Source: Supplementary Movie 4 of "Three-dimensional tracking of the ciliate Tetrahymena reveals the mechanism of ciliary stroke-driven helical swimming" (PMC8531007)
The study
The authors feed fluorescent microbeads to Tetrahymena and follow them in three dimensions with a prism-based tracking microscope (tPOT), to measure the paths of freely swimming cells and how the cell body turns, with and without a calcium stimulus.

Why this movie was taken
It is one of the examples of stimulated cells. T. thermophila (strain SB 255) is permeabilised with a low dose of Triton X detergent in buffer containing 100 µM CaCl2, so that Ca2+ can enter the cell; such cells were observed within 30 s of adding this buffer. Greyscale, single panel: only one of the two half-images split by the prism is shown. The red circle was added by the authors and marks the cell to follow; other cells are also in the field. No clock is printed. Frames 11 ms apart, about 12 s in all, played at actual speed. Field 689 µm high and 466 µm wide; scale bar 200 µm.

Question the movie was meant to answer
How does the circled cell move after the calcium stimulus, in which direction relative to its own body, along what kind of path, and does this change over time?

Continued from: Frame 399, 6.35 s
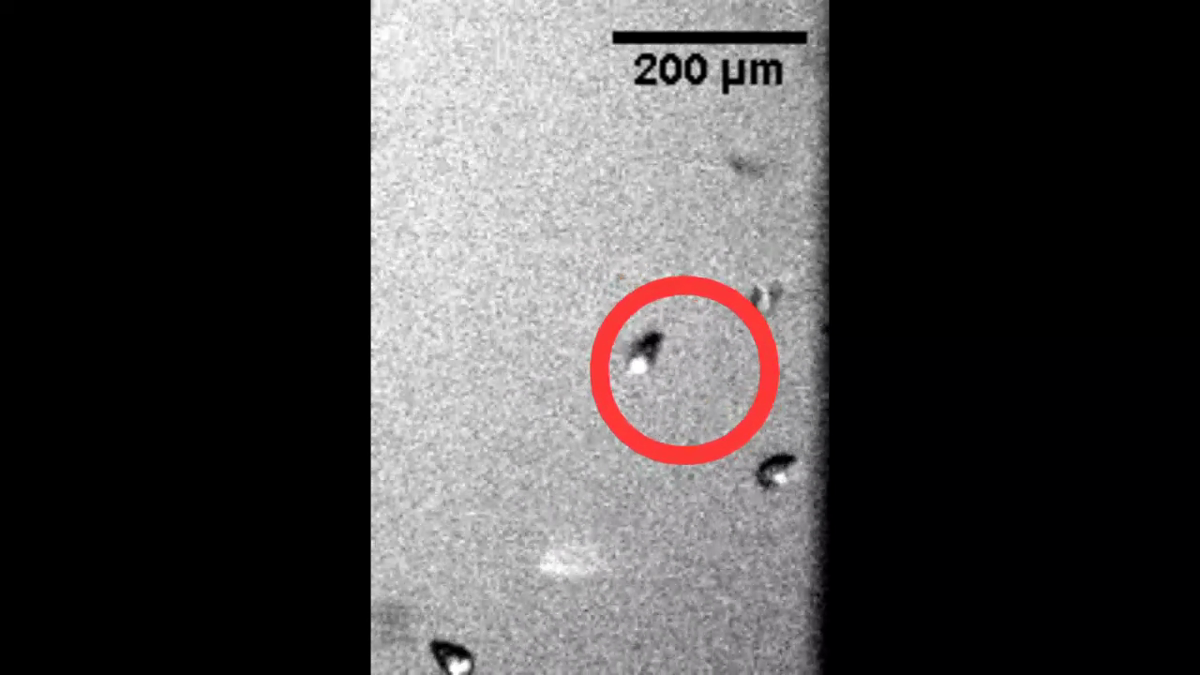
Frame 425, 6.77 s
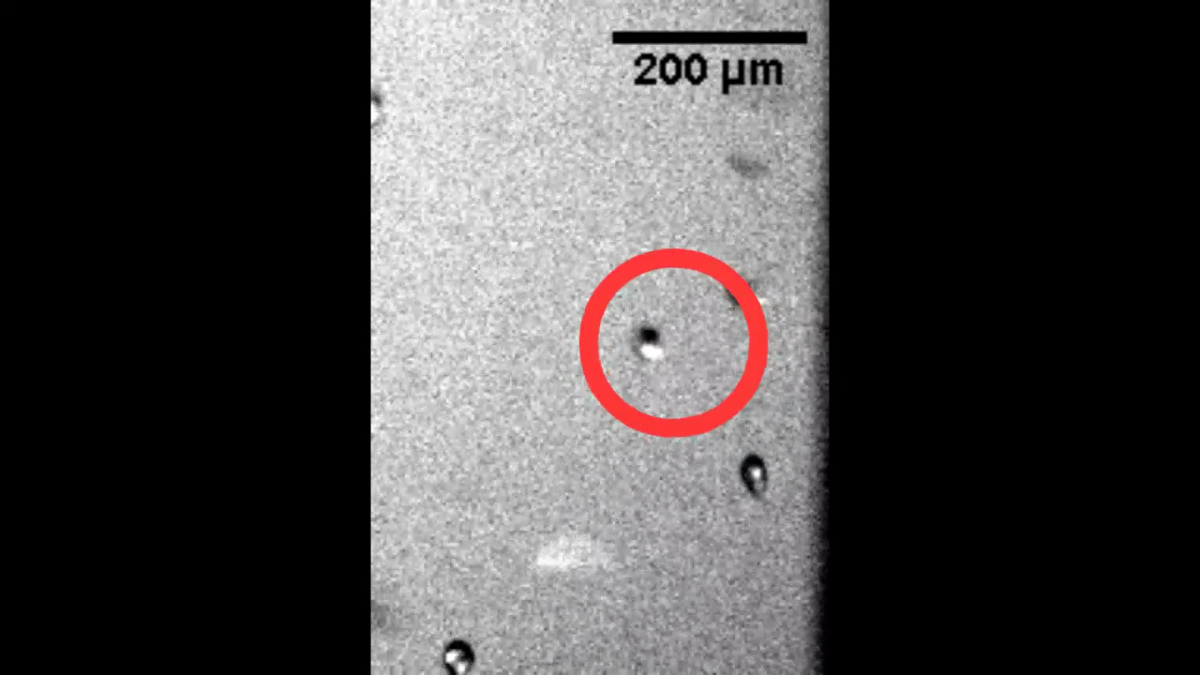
The circled cell tips until it points almost along the line of sight, so its projected advance nearly stops even though its cilia may still be driving it. From 6.35 to 6.64 s its body shortens from roughly 50 to 34 µm, about its own width, so the view is close to end-on. At so steep a tilt, even 100 µm/s of swimming along the body would show as little more than 20 to 30 µm/s; the cell's centre shows about 10 to 20. Its axis keeps swinging, by about 50° overall, although angles are exaggerated in this pose. A fall in thrust cannot be excluded, but the near-stop does not require one, so it neither confirms nor ends the recovery suggested at 6.35 s.

Two sharper neighbours also reorient strongly, passing through rounded, end-on-like views while travelling little. That suggests a shared response to the treatment, with each cell turning on its own timing rather than being carried by flow.

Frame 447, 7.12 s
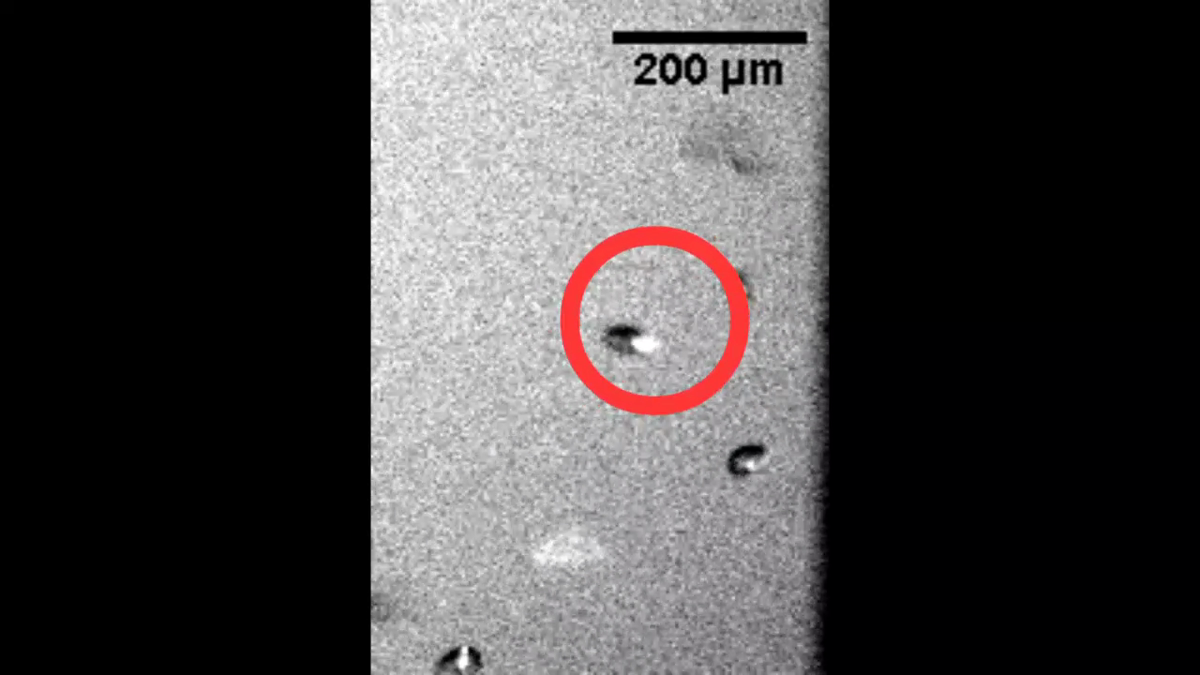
The circled cell swings its dark end, probably the front, back into view and moves off that way, so its cilia are still both reorienting and propelling it after the near end-on pose. From 6.77 to 7.12 s the body lengthens in projection from about 39 to nearly 60 µm and the axis swings roughly 50°. Its centre shifts about 18 µm toward the dark end, speeding up from 20 to 40 µm/s to about 80 to 90 by the end. The dark end travels about 25 µm and the bright end only about 10. A cell that simply swims forward while tipping back toward the image plane would show this: the tilt moves its two ends apart in projection, adding to the front's advance and cancelling most of the rear's. A turn about a nearly fixed rear, as with partial ciliary reversal, cannot be excluded, but is not needed.

The sharp neighbour below swings from long and tapered, through rounded at 6.88 s, to a different axis, shifting about 17 µm. It too turns strongly for little travel.

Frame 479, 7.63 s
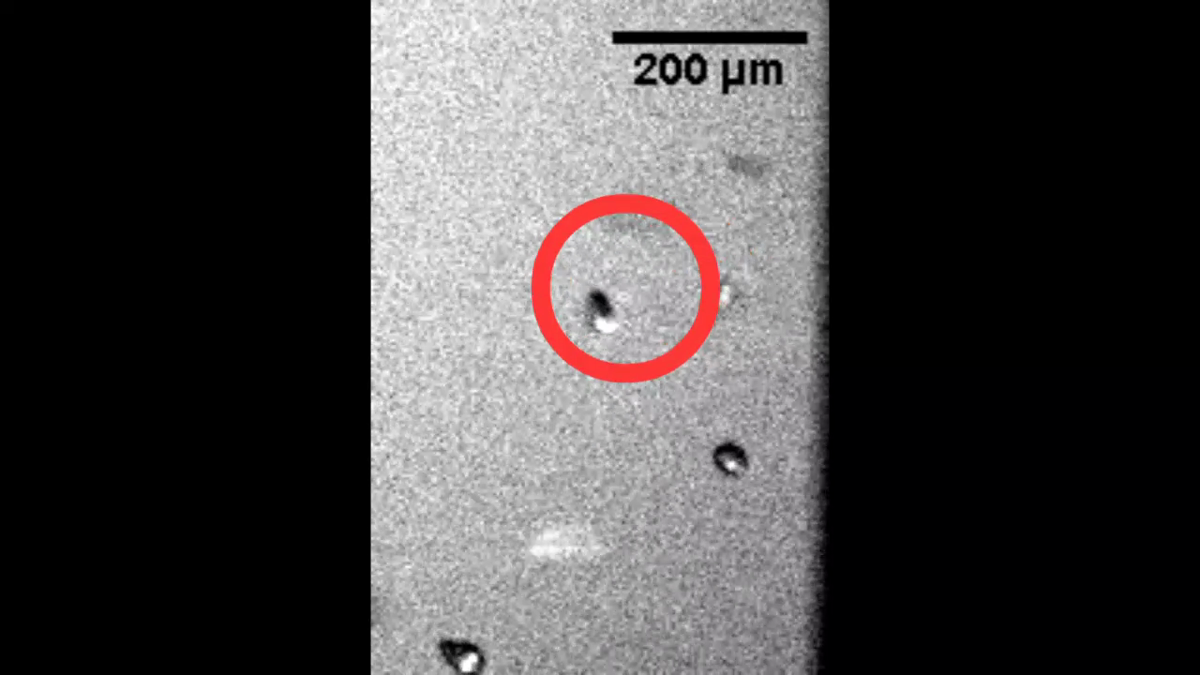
The circled cell is swimming dark end first again, so its cilia are producing net thrust along the body as well as turning it. From 7.12 to 7.29 s it moves along its own axis at about 95 µm/s. The axis then swings roughly 45° and the path bends with it, while projected speed dips to about 80 µm/s near 7.4 to 7.5 s and climbs again to about 100. Overall the cell travels about 43 µm. The bright end follows by a similar distance, as expected of a body swimming along its own axis rather than pivoting on its rear.

The path so far alternates between curved runs and slower stretches in which the body looks short. Fluctuating ciliary Ca2+ could shift the stroke angle this way, but a steady, lopsided beat on a wide helix tilted in depth would also look like this in projection, and fits the coupling of slowing with shortening.

The sharp neighbour below passes through a rounded view at 7.29 s and shifts about 17 µm; the lowest one reorients almost in place. Shared flow therefore cannot explain the circled cell's run.

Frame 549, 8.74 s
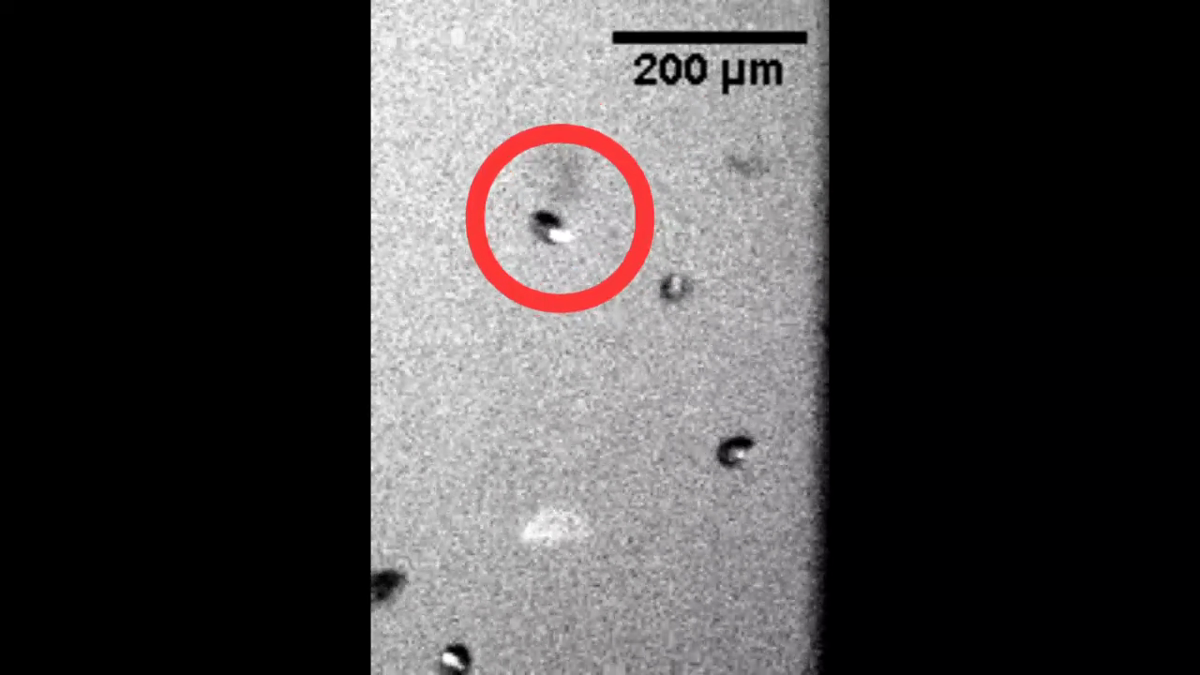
The circled cell now makes its longest sustained run, dark end first, so its cilia keep turning their beat into thrust along the body. It covers about 120 µm of path in 1.1 s, mostly at 100 to 125 µm/s, slowing to about 65 µm/s only at the end, as the body shortens to about 45 µm. From 7.82 to 8.55 s the body axis swings about 50° and the path bends with it in a smooth arc, far slower than the early full turns every 0.4 s. The leading end looks tapered in the long views, strengthening its reading as the front and this as forward swimming.

Partial recovery is therefore more likely than I allowed at 7.63 s, probably through falling ciliary Ca2+, although speed is still well below the roughly 400 µm/s of untreated cells (PMC12517402). The arc, with slowing again tied to foreshortening, is what one stretch of a wide helix would give.

The two sharp lower neighbours still gyrate almost in place, repeating similar poses after roughly 0.75 s. Cells apparently differ in Ca2+ load or recovery, and flow cannot explain the run.

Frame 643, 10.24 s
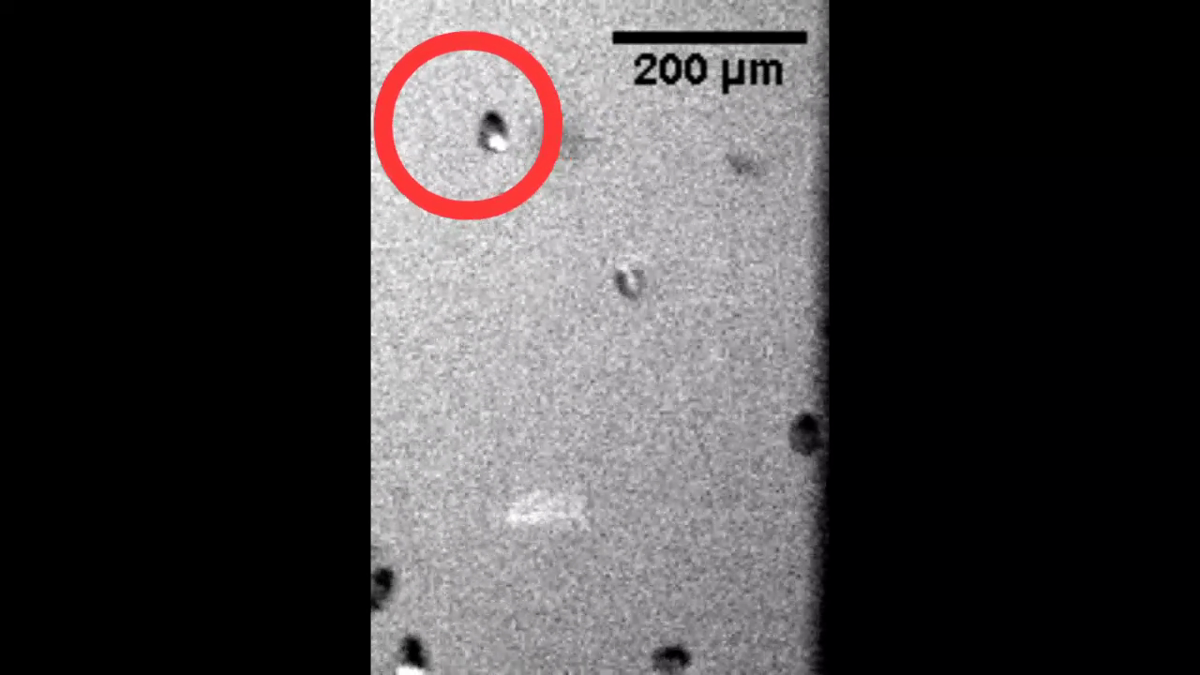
The circled cell is still swimming dark end first, and its path now winds from side to side once every 1.25 s or so, as a wide helix seen from the side would. Its cilia therefore still push it forward while turning its axis about three times more slowly than in the early backing phase. From 8.74 to 9.24 s the axis and path turn one way, from 9.24 to 9.86 s they swing back by roughly 50°, and by 10.24 s the axis and direction return. The short, oblique pose recurs too, at about 8.85 and 10.1 s. Tilted thrust plus body roll would bend the path in this way, without any change in beat within each turn.

The cell covers about 145 µm of path, 120 µm net, in 1.5 s. Speed peaks at 120 to 140 µm/s in the long poses, falls to about 45 µm/s near 10.05 s when the body is short, and has begun to rise again by 10.24 s. Tilt toward the line of sight explains most of this, so weakening thrust is not needed. Falling ciliary Ca2+ remains only a probable cause of the forward swimming, and speed is still below normal.

A lower neighbour, after a rounded pose at 9.49 s, also breaks into a curved run, at about 120 µm/s in a different direction, again suggesting cells recover on their own timing.

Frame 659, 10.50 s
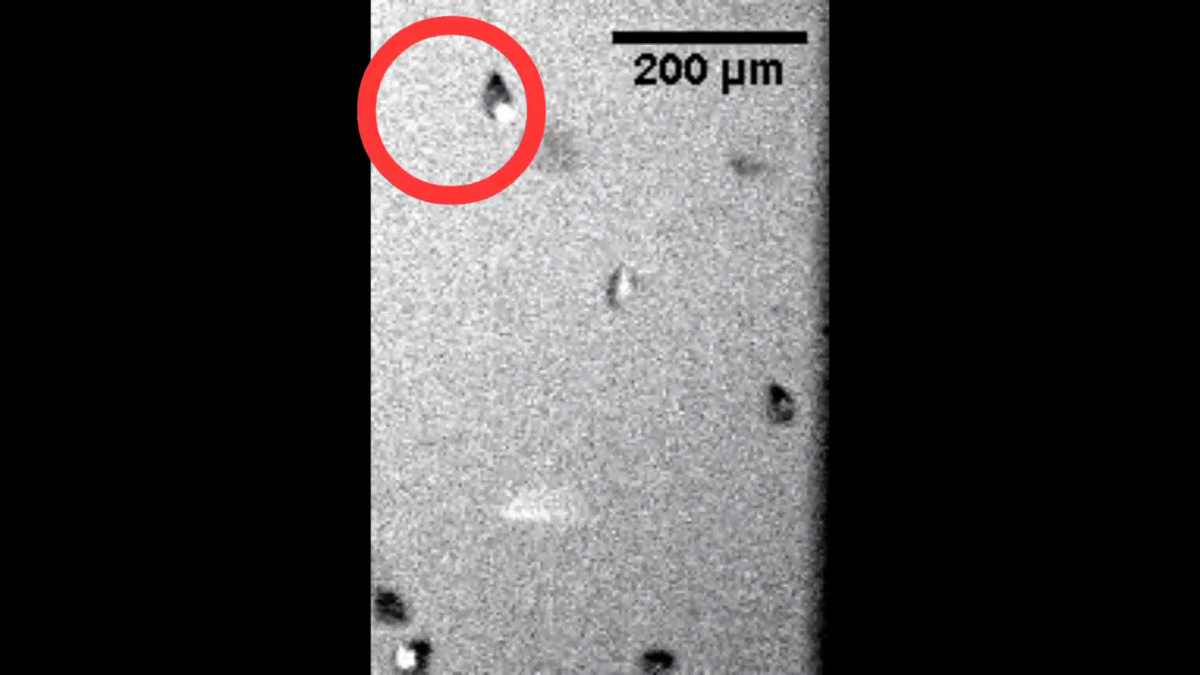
The circled cell swims forward again, almost along its own axis, so the slowing near 10.05 s was not a lasting loss of ciliary drive. In 0.26 s it advances about 37 µm, dark end first, or roughly 140 µm/s, among the fastest stretches so far though still well below normal. It lengthens from about 40 to 53 µm, with nearly the same heading, so it has tipped back toward the image plane. Because the cell is itself over 30 µm wide, the short view around 10.1 s means a tilt of some 60°, enough to hide at least half of its speed. The rise and fall in projected speed therefore mostly follow the body's tilt around the helix, with little change in thrust required.

The sharply tapered dark end leads, strengthening its reading as the front. A neighbour at the far side also runs tapered end first, at about 130 to 150 µm/s, while another swings its bright end around with little travel. Recovery thus remains uneven among cells, probably reflecting different ciliary Ca2+ levels.

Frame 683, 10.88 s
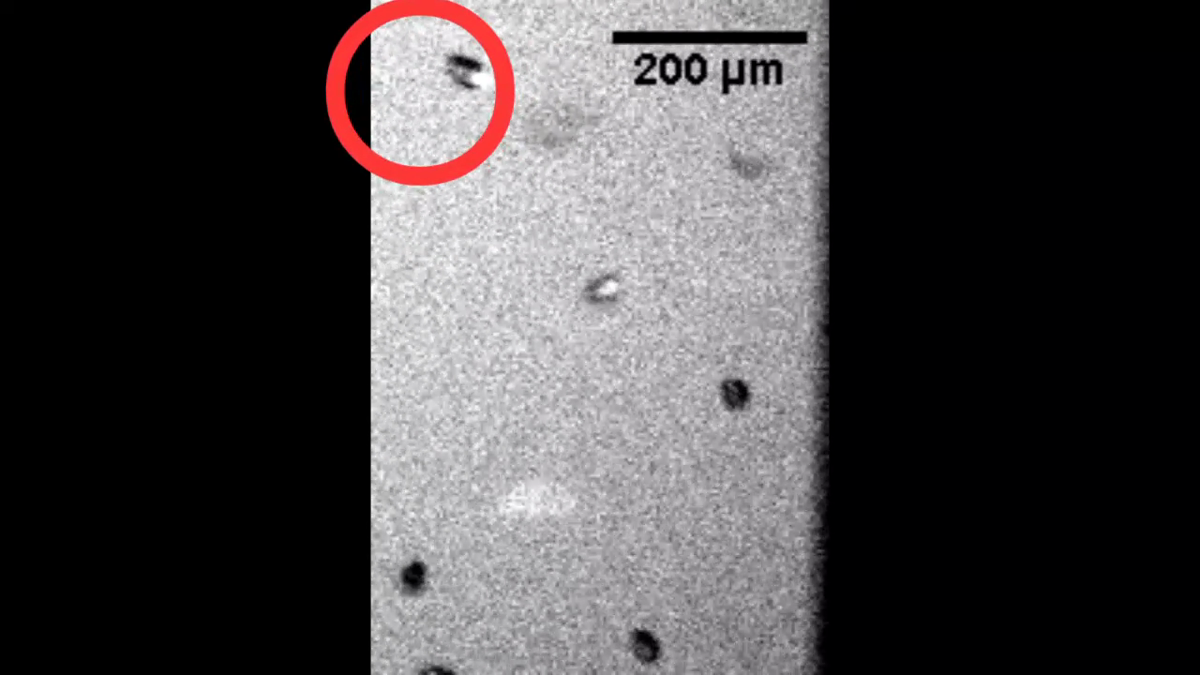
The circled cell keeps swimming forward while its path bends sharply, so its cilia are supplying forward thrust and turning torque together. It covers about 42 µm in 0.38 s, roughly 110 µm/s, with no stall. The body axis swings about 45° and the direction of travel follows, with the dark end leading. The straight heading of the previous moment was therefore one limb of the helix, and this bend comes a little over one second after the last one of the same sense, as before. The body stays fairly long, so much of this turn lies near the image plane. By 10.88 s a lighter strip separates two dark flanks, perhaps because the cell has rolled to show another face, though tilt alone could change its refraction this way.

The far-side neighbour still runs at about 125 µm/s but rounds up and slows slightly, and the lower neighbour travels about 38 µm while also rounding. The central one swings roughly 50° with only about 18 µm of travel. Recovery from the presumed Ca2+ load thus remains incomplete and uneven.

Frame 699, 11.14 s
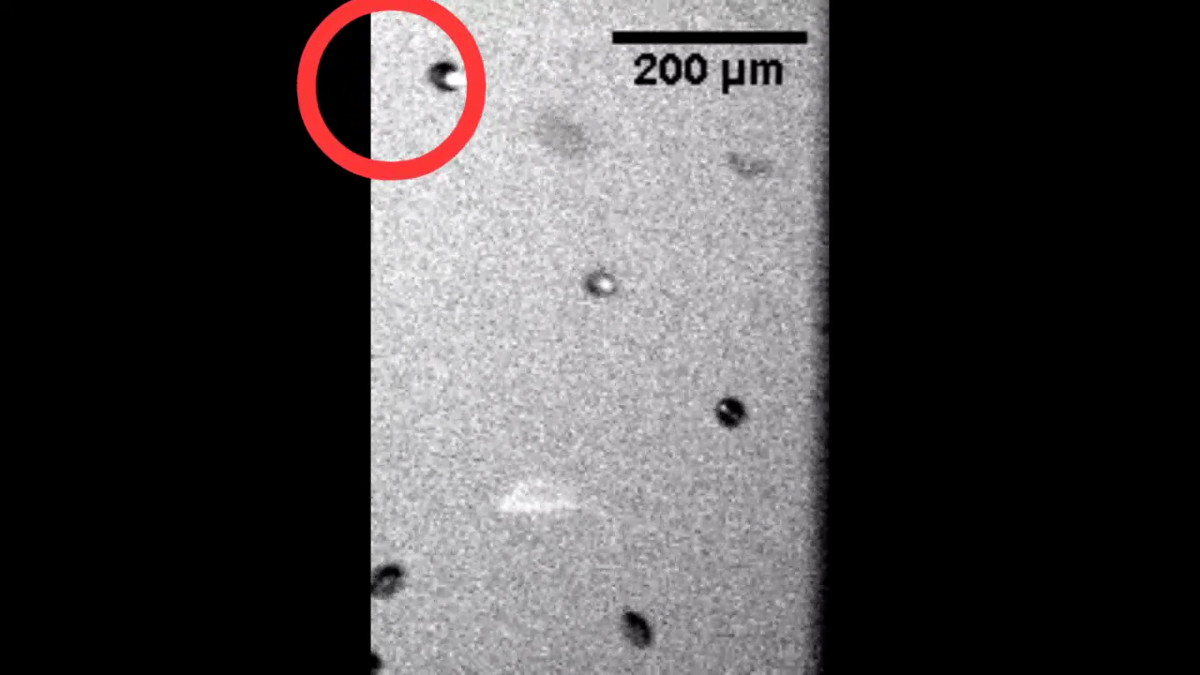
The circled cell keeps swimming forward while its body tips into depth, so its cilia still combine forward thrust with turning torque. It advances about 23 µm in 0.26 s, dark end first and without a stall, or roughly 90 µm/s, against 110 just before. Over the same time it shortens in projection from about 48 to 35 µm, and its axis swings only some 10 to 15° within the image plane, so most of this turn is in depth. By 11.14 s the view is nearly end-on, and that tilt can account for the slowing, so weaker thrust need not be involved; a helix passing through depth would look like this, and the same slowing came about one turn earlier, near 10.05 s. The two dark flanks merge into a cup around the bright end as the cell shortens, so the lighter strip at 10.88 s is weak evidence for roll.

The far-side neighbour, now nearly round, slows to about 75 µm/s, and the lower-left one travels at about 100 µm/s in another direction. The central cell barely advances, so swimming recovery still differs between cells and shared flow cannot explain it.

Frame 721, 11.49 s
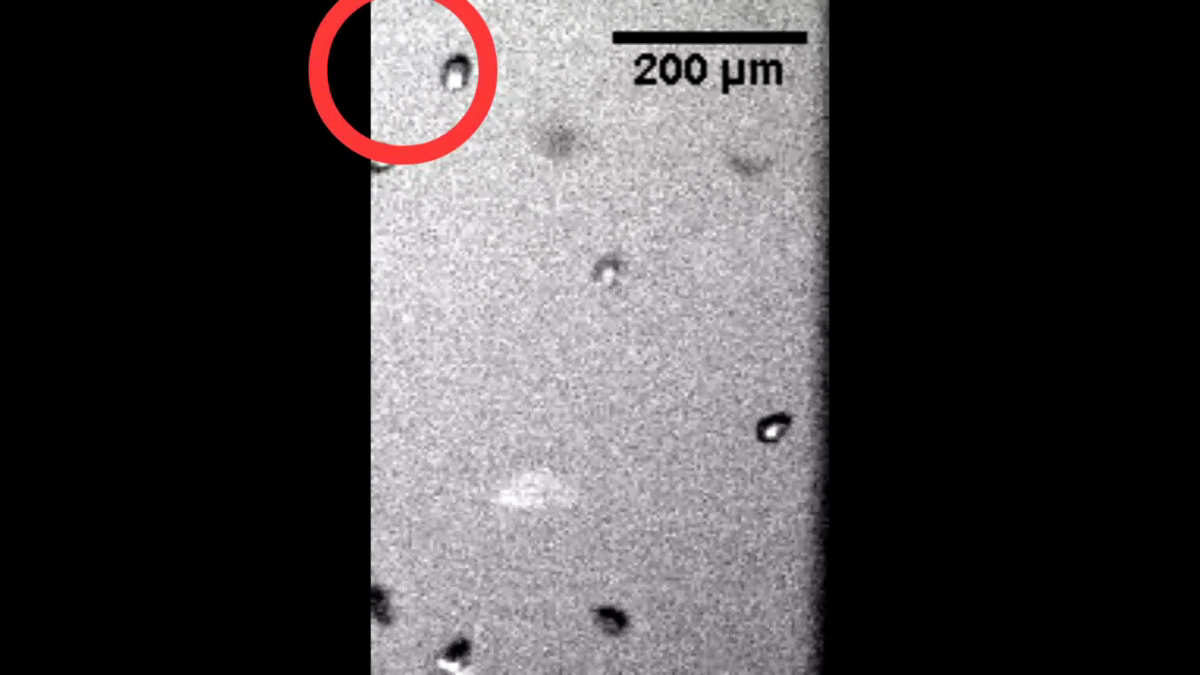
The circled cell turns through depth and comes out on a new heading, so its cilia are still bending its forward path around the helix. From 11.14 to 11.31 s it shortens until nearly round, close to end-on, and its centre barely moves. The dark end, probably the front, then emerges about 85° from its old direction, and by 11.49 s the cell begins to lengthen and travels that way, covering about 10 µm in the last 0.1 s. That restart supports the tilt explanation I gave at 11.14 s: the cell was probably swimming along the line of sight, though a brief loss of thrust cannot be excluded. Because a nearly end-on axis exaggerates projected angles, the true turn may be smaller, as on a wide helix. The pause falls about 1.2 s after the slowing near 10.05 s, so it is probably the same phase of the next turn.

The far-side neighbour likewise lengthens after its rounded view and speeds up to about 150 µm/s. The central cell reorients but travels only about 16 µm, so recovery remains uneven.

